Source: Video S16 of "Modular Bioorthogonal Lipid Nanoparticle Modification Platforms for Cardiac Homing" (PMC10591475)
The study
The authors build a two-part protein system to coat lipid nanoparticles (LNPs) after they are formed. One part anchors in the lipid membrane and carries GFP; the other carries mCherry and CshA, a bacterial adhesin domain that binds fibronectin. Coated LNPs and control proteins are tested on C2C12 mouse myoblasts and in living zebrafish larvae.

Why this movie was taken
It is a protein-only control. Protein fusion 2 (CshA-mCherry-SpyTag, with no membrane anchor, no GFP and no LNPs) was microinjected (2 nL, 30 µM) into the duct of Cuvier of a larva 2 days postfertilization. The caudal vein plexus (venous vessels) was filmed live on a confocal laser scanning microscope; the heart and dorsal aorta were filmed in companion movies. Red is mCherry, so it reports the injected protein. Single panel; the printed clock runs from 0.00 to about 30.30 s. Scale bar 10 µm.

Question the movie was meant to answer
How is the injected protein, without LNPs, distributed in the caudal vein plexus, and does that change during filming?

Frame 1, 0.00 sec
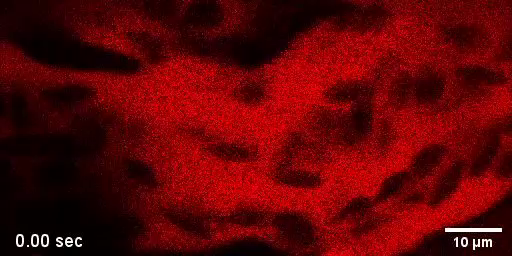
The caudal vein plexus is a mesh of wide, thin-walled venous channels in the larval tail, where blood returning from the caudal artery spreads around islands of tissue before heading back to the heart. At two days its lumen carries plasma and nucleated red cells. Known from other work, its venous endothelium includes scavenger cells that clear circulating particles and macromolecules, and macrophages sit close by. The experiment asks whether CshA-mCherry, with no lipid anchor or particle, stays in the plasma, sticks to the wall, perhaps through fibronectin, or is captured by cells.

At the start, the protein is mostly dissolved in plasma: mCherry fills the broad, branching lumen almost evenly. Dark ovals and spindles about 5–9 µm long, several in a row along the lower channel, are probably red cells seen at different angles, displacing labelled plasma and excluding the protein. The larger dark areas bordering the channels are probably tissue outside the vessels or between them, so most protein remains intravascular. No bright rim follows the endothelium and no bright puncta mark uptake, so binding or capture, if present, is hidden beneath the plasma signal. One frame cannot show whether the blood is flowing.

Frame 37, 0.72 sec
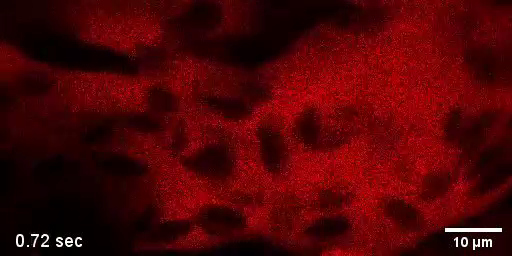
The plexus is actively perfused: its red cells run from the end marked by the narrow, tapering tissue island toward the opposite end, at roughly 120–250 µm/s in the lane beside the lower wall. Neighbouring cells there shift together by about a cell spacing every 0.06 s, which is why the row along the lower channel is so quickly made of other cells. This supports reading the moving ovals as blood cells displacing labelled plasma, and their varied shapes probably come from flattened, elliptical cells tumbling. In contrast, one dark oval at the upper side of the central channel stays in place, so it is probably not a free red cell but an attached cell, a tissue pillar or a bulge of the wall. A round dark cell about 6 µm across also sits still in the dimmer side channel above the main lumen.

CshA-mCherry stays spread through the plasma and still outlines the lumen, with no continuous wall rim or clearly filling cell. The lumen loses nearly a fifth of its brightness, mostly within the first 0.4 s, too fast for clearance without matching accumulation elsewhere; mCherry photobleaching or reversible dark states, or a focus shift, are likelier. One small patch at the lower vessel margin stays relatively bright, possibly slow plasma or bound protein.

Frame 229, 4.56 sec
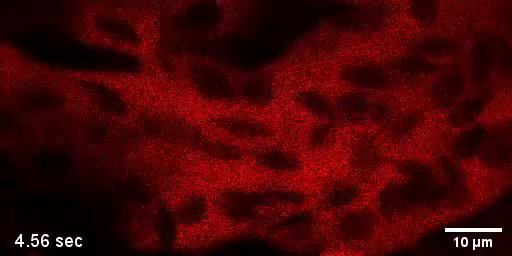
The plexus keeps perfusing, but its blood moves at very different speeds across one lumen. Red cells in the lower lane keep running at roughly 200 µm/s, whereas single spindle-shaped cells beside the upper wall, just upstream of the small oval, slow sharply: one creeps toward it at about 30 µm/s from 1.3 to 2.0 s, and another nearly stops some 9 µm short of it from about 4.05 s. The wall and the oval probably shelter a slow layer there; weak adhesion could add to it. Local hematocrit also varies: at 4.32 s the lumen is fairly open, and by 4.56 s more than a dozen cells crowd it. Many lie lengthwise, perhaps aligned by flow, though line-by-line scanning can stretch fast cells.

The oval itself edges about 0.5 µm downstream while neighbouring tissue stays put, which suits a cell moving along the wall better than a rigid wall feature. CshA-mCherry still fills the plasma, with no further steady loss after the early drop and no endothelial rim or filling phagocyte. The bright patch at the lower margin loses about a fifth of its signal while nearby plasma holds steady. A fixed, poorly replenished pool that bleaches would do this, so bound or trapped protein fits better than flowing plasma, although focus could contribute.

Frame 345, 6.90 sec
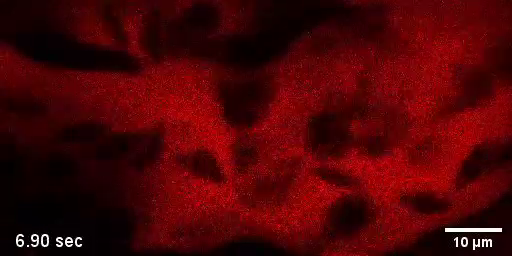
The plexus stays perfused, with hematocrit swinging rather than falling steadily. Cells cover nearly half of the lumen at 4.62 s, about a fifth at 4.86 s, nearly half again at 6.54 s and somewhat less at 6.90 s, so dense groups and open plasma alternate within fractions of a second. A large round cell about 8 µm across lies near the lower wall at 6.90 s, perhaps a face-on red cell or a leukocyte. At the roughly 200 µm/s of that lane, similar cells at 6.12 and 6.48 s must be different ones.

Beside the upper wall, flow is far slower. The cell held up there from about 4.05 s moves on, reaches the small oval near 4.75 s and leaves. From about 6.4 s another cell drifts up to the oval and stays against it, turning it into a broad wedge joined to the tissue above. Several tenths of a second in contact is long compared with the main stream, so this is real slowing, by sheltered flow or weak contact.

CshA-mCherry still fills the plasma, without wall rims or newly bright cells. Patchy dimming is probably red cells just outside the focal plane, while the lower-margin patch goes on fading faster than the plasma.

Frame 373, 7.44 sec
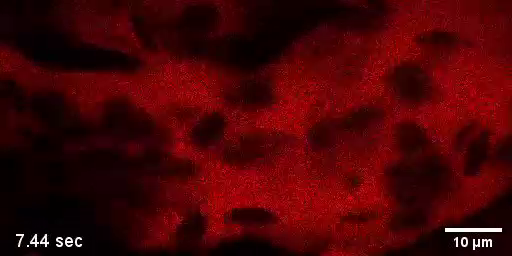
The plexus carries another passing group of red cells, which string out along the central channel around 7.1 s and form scattered cells and a cluster toward the lower wall by 7.44 s. The cells are carried downstream together, by a body length or more every 0.06 s. The large round cell by the lower wall is gone by 6.96 s, with labelled plasma in its place, so it was a free cell passing through.

The wedge on the upper wall proves temporary. Its extra part clears by about 7.2 s, leaving the smaller oval, so a cell had been held against the oval for roughly half a second before being swept on. Slow flow beside this obstacle, perhaps with weak contact, could explain the hold-up; specific adhesion cannot be shown. Meanwhile the round cell in the dimmer side channel remains where it was from the start, as if lodged there.

CshA-mCherry remains in the plasma. The lumen is slightly dimmer, within its usual fluctuation, and no wall rim or filling cell suggests binding or uptake.

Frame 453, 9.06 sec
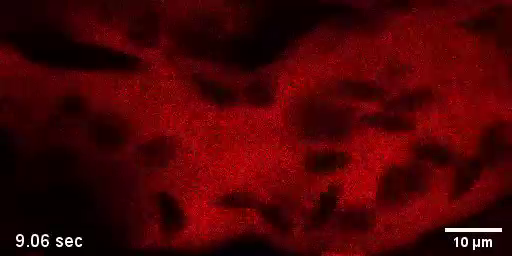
The plexus stays briskly perfused, and the new event lies in its dimmer side channel: the round cell, about 6 µm across, that had sat there since the start loses its outline between about 8.2 and 8.6 s and shifts from its place. It was probably a blood cell wedged in a narrow passage that now slips along it or out of focus.

In the main lumen, local hematocrit swings within about a second. The central and downward-sloping parts hold few red cells at 8.22 s, fill by 8.76 s, and by 9.06 s the middle clears while cells crowd one side. Beside the upper wall, a spindle-shaped cell appears at 8.52 s and moves about 8 µm toward the oval by 8.82 s, near 25 µm/s, roughly a tenth of the speed of the lower lane. It meets the oval at 8.88 s and is gone by 8.94 s; the spindle there at 9.06 s is a second cell repeating the path. Brief contact followed by release argues against firm adhesion.

The oval persists, having edged about 1 µm downstream since the start. CshA-mCherry remains plasma-borne, the lower-margin patch keeps fading, and neither a wall rim nor a filling cell appears.

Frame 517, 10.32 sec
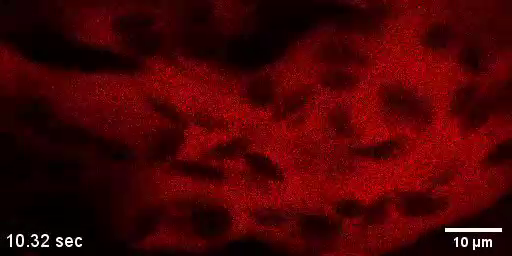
The plexus remains briskly perfused, and its red cells keep redistributing rather than settling. They bunch at the upstream end of the lumen at 9.24 s, leaving cell-free plasma along part of the lower channel, then scatter. By 10.32 s several line the lower wall while others lie obliquely in mid-channel. This mixing probably reflects irregular cell arrival from converging channels, and cells crossing the dim upstream branch displace labelled plasma there, which explains patchy dimming without protein loss.

The second spindle-shaped cell meets the upper-wall oval at 9.12 s and has left by 9.18 s, so contact was again brief. In the side channel above, the outline of the formerly lodged cell stays indistinct, and from about 10 s another cell-sized profile appears, suggesting that the passage is starting to move.

CshA-mCherry still fills the plasma, with no endothelial rim or filling cell. The lower-margin patch now barely stands out from nearby plasma: it has lost about a third of its signal since the first seconds while that plasma has hardly changed, so this fixed pool is being bleached, released or lost from focus rather than growing.

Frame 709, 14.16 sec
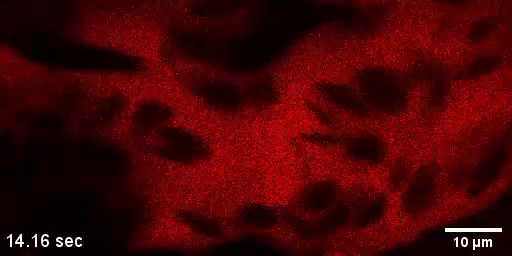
The plexus reopens one of its side channels. A round cell creeps along the dimmer passage above the main lumen from about 10.3 s, at only some 5 µm/s, and is gone by about 12 s; afterwards cell shadows pass through repeatedly at tens of µm/s and the plasma signal there is higher. A cell jammed in a narrow branch and then released would do this, although a slow focus change could add to it.

In the main lumen red cells still arrive in uneven groups: mid-channel is nearly cell-free at 12.24 s, scattered cells cross it by 12.90 s, and by 14.16 s cells flank a pool of clear plasma. Thin slivers lie next to broad ovals, as expected if flattened red cells present edge and face at once.

The upper-wall oval widens into a wedge at 10.98, 12.24 and 14.16 s and stands alone at 11.58 and 13.50 s. Each time a cell runs in along the wall from upstream, slows to about 50 µm/s or less, and leaves, so the oval lies on a slow near-wall path.

CshA-mCherry remains in the plasma, with bright mid-lumen signal at 14.16 s, while the lower-margin patch fades further. No wall rim or filling cell appears.

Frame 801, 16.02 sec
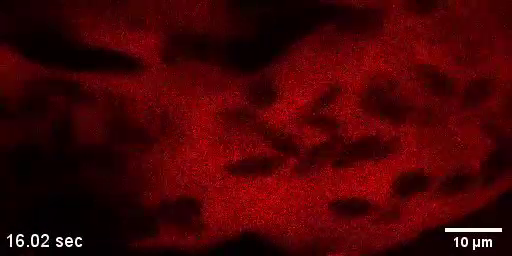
The plexus keeps flowing briskly, and even red cells beside its lower wall do not linger. At 15.36 s a row lies largely lengthwise along that wall; it shifts downstream as a group, and by 15.72 s most of the stretch holds plasma alone. At 16.02 s other cells cross mid-channel as oblique spindles and slivers. Cells in this near-wall lane run at roughly 200–240 µm/s, slower than those in mid-channel, as expected from drag at the wall, but far too fast for adhesion.

The upper-wall oval persists, mostly alone, about 1.5 µm downstream of where it began. At 14.46 s its extension points into the lumen, where a passing cell overlaps it.

CshA-mCherry still fills the plasma. The lumen dips slightly at 15.06 s, when cells look crowded and blurred, and is similar again by 15.72 s, which fits displacement by out-of-focus cells better than clearance. Averaged over seconds, plasma is some 6% dimmer than in the first three seconds, a slow loss that bleaching, focus or clearance could cause. No wall rim or filling cell appears.

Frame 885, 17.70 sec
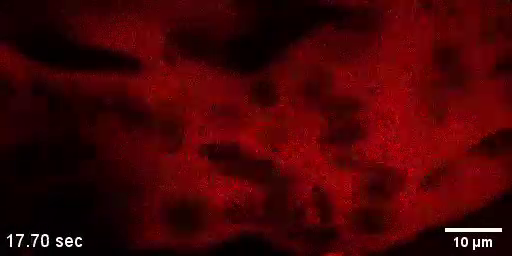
The plexus stays briskly perfused, and its blood cells now show more of their broad faces. Oblique spindles dominate mid-channel at 16.02 s. By 16.56 s, when the lumen is crowded, round profiles up to about 8 µm across mix with narrow ones, and at 17.40 s several slivers fan out at different angles in the downstream half. Flattened red cells tumbling in merging streams would give this mixture, although the largest, darkest round cells could be leukocytes or other immature blood cells. Round cells at 16.56, 16.86 and 17.10 s occupy different places, so none is seen to settle.

CshA-mCherry remains in the plasma. Some cells look only partly dark, probably because they fill just part of the optical slice; none carries a bright outline, so binding to blood cells is not evident. The lumen dims and blurs by 17.70 s after being brighter at 17.40 s, too fast for clearance. The upper-wall oval goes on creeping, about 0.2 µm downstream in this interval, while its neighbours rush past, and no wall rim or filling cell appears.

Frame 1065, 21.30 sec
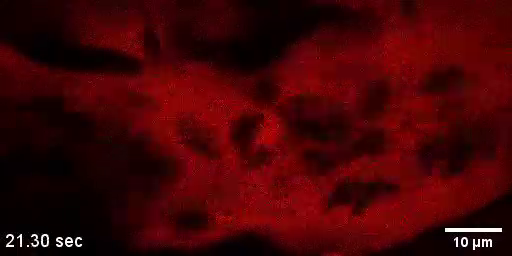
The plexus stays briskly perfused, and a labelled particle now traces one of its side routes. A compact, intensely bright body appears at 19.80 s in the gap between the two tissue islands, travels about 13 µm downstream along the dim side channel by 20.10 s, near 45–50 µm/s, and fades from the plane. A similar body enters on the far side of the island at 20.40 s and heads into the main lumen by 20.52 s at about 90 µm/s, so it is probably the same one rejoining the flow. It could be an aggregate of CshA-mCherry or a small cell or fragment that carries it. Its passage shows that this dim region is perfused vessel, not solid tissue, and that the particle is not retained.

The same gap holds a dark oval at 20.70 s and a thin sliver at 21.30 s, so blood cells use the junction too. In the main lumen, spindles at 19.50 s give way to touching, irregular groups by 21.30 s, most simply crowded, overlapping cells.

The rest of the protein stays in the plasma; the lumen recovers from its 17.70 s dip by 18.30 s and dims again by 21.30 s. The upper-wall oval persists, and no wall rim or filling cell appears.

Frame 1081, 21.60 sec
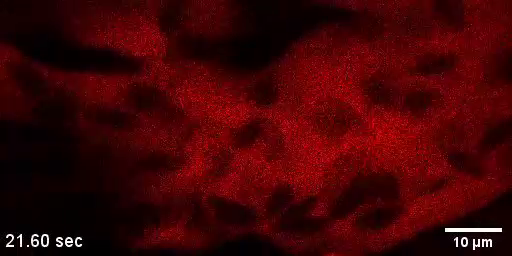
The plexus clears its crowded red cells almost at once: the touching groups at 21.30 s are gone by 21.36 s, replaced by separate ovals and spindles with open plasma between them. This weakens true clumping and favours brief overlap of passing cells. A typical step explains the speed of the change: in 0.06 s cells advance about 12 µm in the lower lane and 17 µm or more in mid-channel, roughly 200 and 300 µm/s, so neighbours overtake each other and groups break up. By 21.60 s several cells lie obliquely along the lower wall, where much of the stretch was open plasma at 21.36 s, so they are newly arrived rather than adherent.

The sliver between the tissue islands also clears by 21.36 s, leaving labelled plasma, which supports an open, perfused junction. The upper-wall oval does not visibly move over this short interval.

CshA-mCherry signal rebounds within 0.06 s, so the dimming at 21.30 s was not clearance. The protein still fills the plasma, with no wall rim or filling cell.

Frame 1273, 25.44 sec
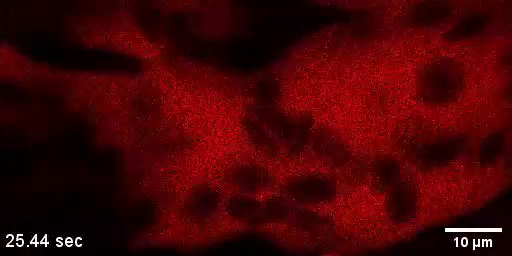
The plexus passes through its widest swing in blood-cell content: cells cover nearly half of the lumen at about 22.1 s and only about an eighth at 23.94 s, when almost the whole channel is clear plasma, before returning to about 40% by 24.18 s. Feeding channels evidently deliver cells in bursts. Cells also pass in curved trains: narrow, edge-on profiles form a broken arc at 24.78 s, and by 25.44 s an oblique string extends from the upper-wall oval between two pools of nearly cell-free plasma. Merging streams that keep their cells partly separate could produce such bands, although a vortex is not shown and scanning can bend fast cells. A crescent at 24.18 s may be a deformed red cell or two overlapping ones. Round cells about 7–8 µm across at 23.52 and 25.44 s lie in different places, so neither is seen to settle.

The upper-wall oval persists, now more than 2 µm downstream of its starting place. CshA-mCherry dims while the lumen is packed, near 22.2 s, and recovers, as displacement of plasma would predict. It still fills the plasma, the lower-margin patch has lost over half its early signal, and no wall rim or filling cell appears.

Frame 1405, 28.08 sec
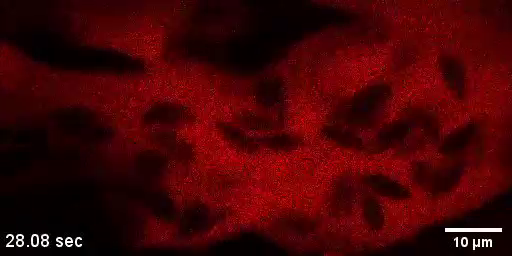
The plexus stays briskly perfused, and the curved band of red cells was only a passing arrangement. The oblique string below the upper-wall oval has dispersed by 25.86 s. A row then lines the lower wall at 26.76 s, about twenty cells are spread through the lumen at 27.18 s, and far fewer remain at 27.66 s. By 28.08 s another group occupies mid-channel and the downstream half, leaving clear plasma beside the lower wall. Individual bands vanish within half a second, yet cells keep favouring the same routes: on average they follow a mid-channel lane and a lower lane with clearer plasma between them. Streams joining from separate channels without fully mixing would give such lanes.

A large dark cell about 9 µm across sits by the lower wall at 26.76 s, perhaps a face-on red cell or a leukocyte, but plasma occupies its place by 27.66 s, so it did not adhere lastingly. The upper-wall oval continues its slow creep, by about 0.1 µm, while other cells pass it.

CshA-mCherry dims at 26.34 s and recovers by 26.76 s, again too reversible for clearance. It remains plasma-borne, with no wall rim or filling cell.

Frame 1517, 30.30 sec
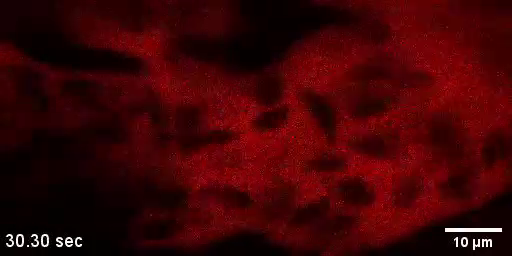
The plexus ends the movie as it began, briskly perfused in the same direction, with red cells arriving unevenly. Few cells occupy the lumen at 28.44 s and separate oblique ovals fill it by 28.80 s. A broken chain runs beside the lower wall at 29.94 s, and by 30.30 s it has given way to scattered cells, as expected of cells carried past in file. Over the whole recording, cell speed rises and falls about 2.9 times per second, from roughly 175 to 290 µm/s in the lower lane, so the heartbeat still drives this venous flow. The upper-wall oval has moved about 2.5 µm downstream in 30 s while nearby tissue shifted only about 0.1 µm along the wall, which favours a slowly crawling or dragged cell over a fixed bulge.

CshA-mCherry still fills the plasma. The lumen brightens at 30.18 s and dims in the last few views, too briefly to judge. Averaged over seconds, plasma has faded about 11% since the first seconds, and the lower-margin patch about 60%. Bleaching explains both if the patch is immobile protein and the plasma is constantly renewed; slow clearance and focus drift remain possible. No wall rim, filling cell or growing deposit appears, so most of the protein is circulating, although weak binding or slow uptake could be masked.

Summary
The caudal vein plexus is a venous mesh that carries blood around islands of tissue. CshA-mCherry fills its plasma from 0.00 s, and unlabelled blood cells, probably mostly red cells, displace it as dark ovals and slivers. They all run one way, from the end with the tapering tissue island toward the opposite end, at about 200 µm/s near the lower wall and 300 µm/s or more in mid-channel. Their speed pulses about 2.9 times per second, close to the 2.7–3.0 beats per second in the companion heart and aorta recordings, so it is heart-driven. Cell content swings widely, from nearly half of the lumen near 22.1 s to about an eighth at 23.94 s, yet on average cells follow two lanes with clearer plasma between.

Not all cells move freely. A round cell sits in a dim side channel until about 8.2 s, a round cell creeps through there until about 12 s, and cells then stream through. Cells beside the upper wall slow to about 25–50 µm/s, or briefly stop, before a small oval. That oval, about 4.5 µm across, itself creeps about 2.5 µm downstream in 30 s, while nearby tissue hardly moves along the wall.

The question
The injected protein is distributed through the plasma of the plexus, between blood cells and largely outside the tissue islands. That overall pattern lasts 30 s: 0.00, 14.16, 21.60 and 30.30 s all show a filled lumen without a continuous wall rim, filling cell or growing deposit. One bright particle crosses a side channel at 19.80–20.10 s and is not retained.

The amount of signal does change. Plasma drops by nearly a fifth within the first 0.4 s, then fades about 11% over the recording. Companion aorta and heart recordings fade by about 9 and 13%, so shared bleaching is a likely cause, but slow clearance is not excluded. One patch at the lower margin fades by about 60% while adjacent plasma barely changes, as a small bound or trapped pool would if it bleached without renewal; a slow focus or wall shift could contribute. Bright plasma could hide further weak binding, and 30 s is too short to exclude slower uptake.

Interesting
First, the upper-wall oval is probably a crawling or dragged blood cell. I am confident that it moves, less so of its identity. In other work, transluminal pillars up to 4 µm across occur in this plexus and are followed over hours (PMC10706262); such a pillar would look similar but should not travel micrometres in seconds. Filming endothelial, macrophage and stem-cell reporters for minutes would test it.

Second, a narrow side channel seems plugged by a cell and then reopened, and red cells arrive in bursts. The bursts do not follow the heartbeat rhythm that is clear in their speed, so uneven splitting and merging, and perhaps plugging, are likelier causes. Faster imaging of labelled red cells at several junctions would test this.

Third, a fibronectin-binding protein mostly leaves the wall without visible enrichment, except perhaps at that fading patch. Soluble plasma fibronectin may occupy CshA, or wall fibronectin may be inaccessible; both are guesses. Bleaching the patch and watching for recovery, imaging after plasma signal clears, comparing a non-binding CshA mutant and staining fibronectin would test them.

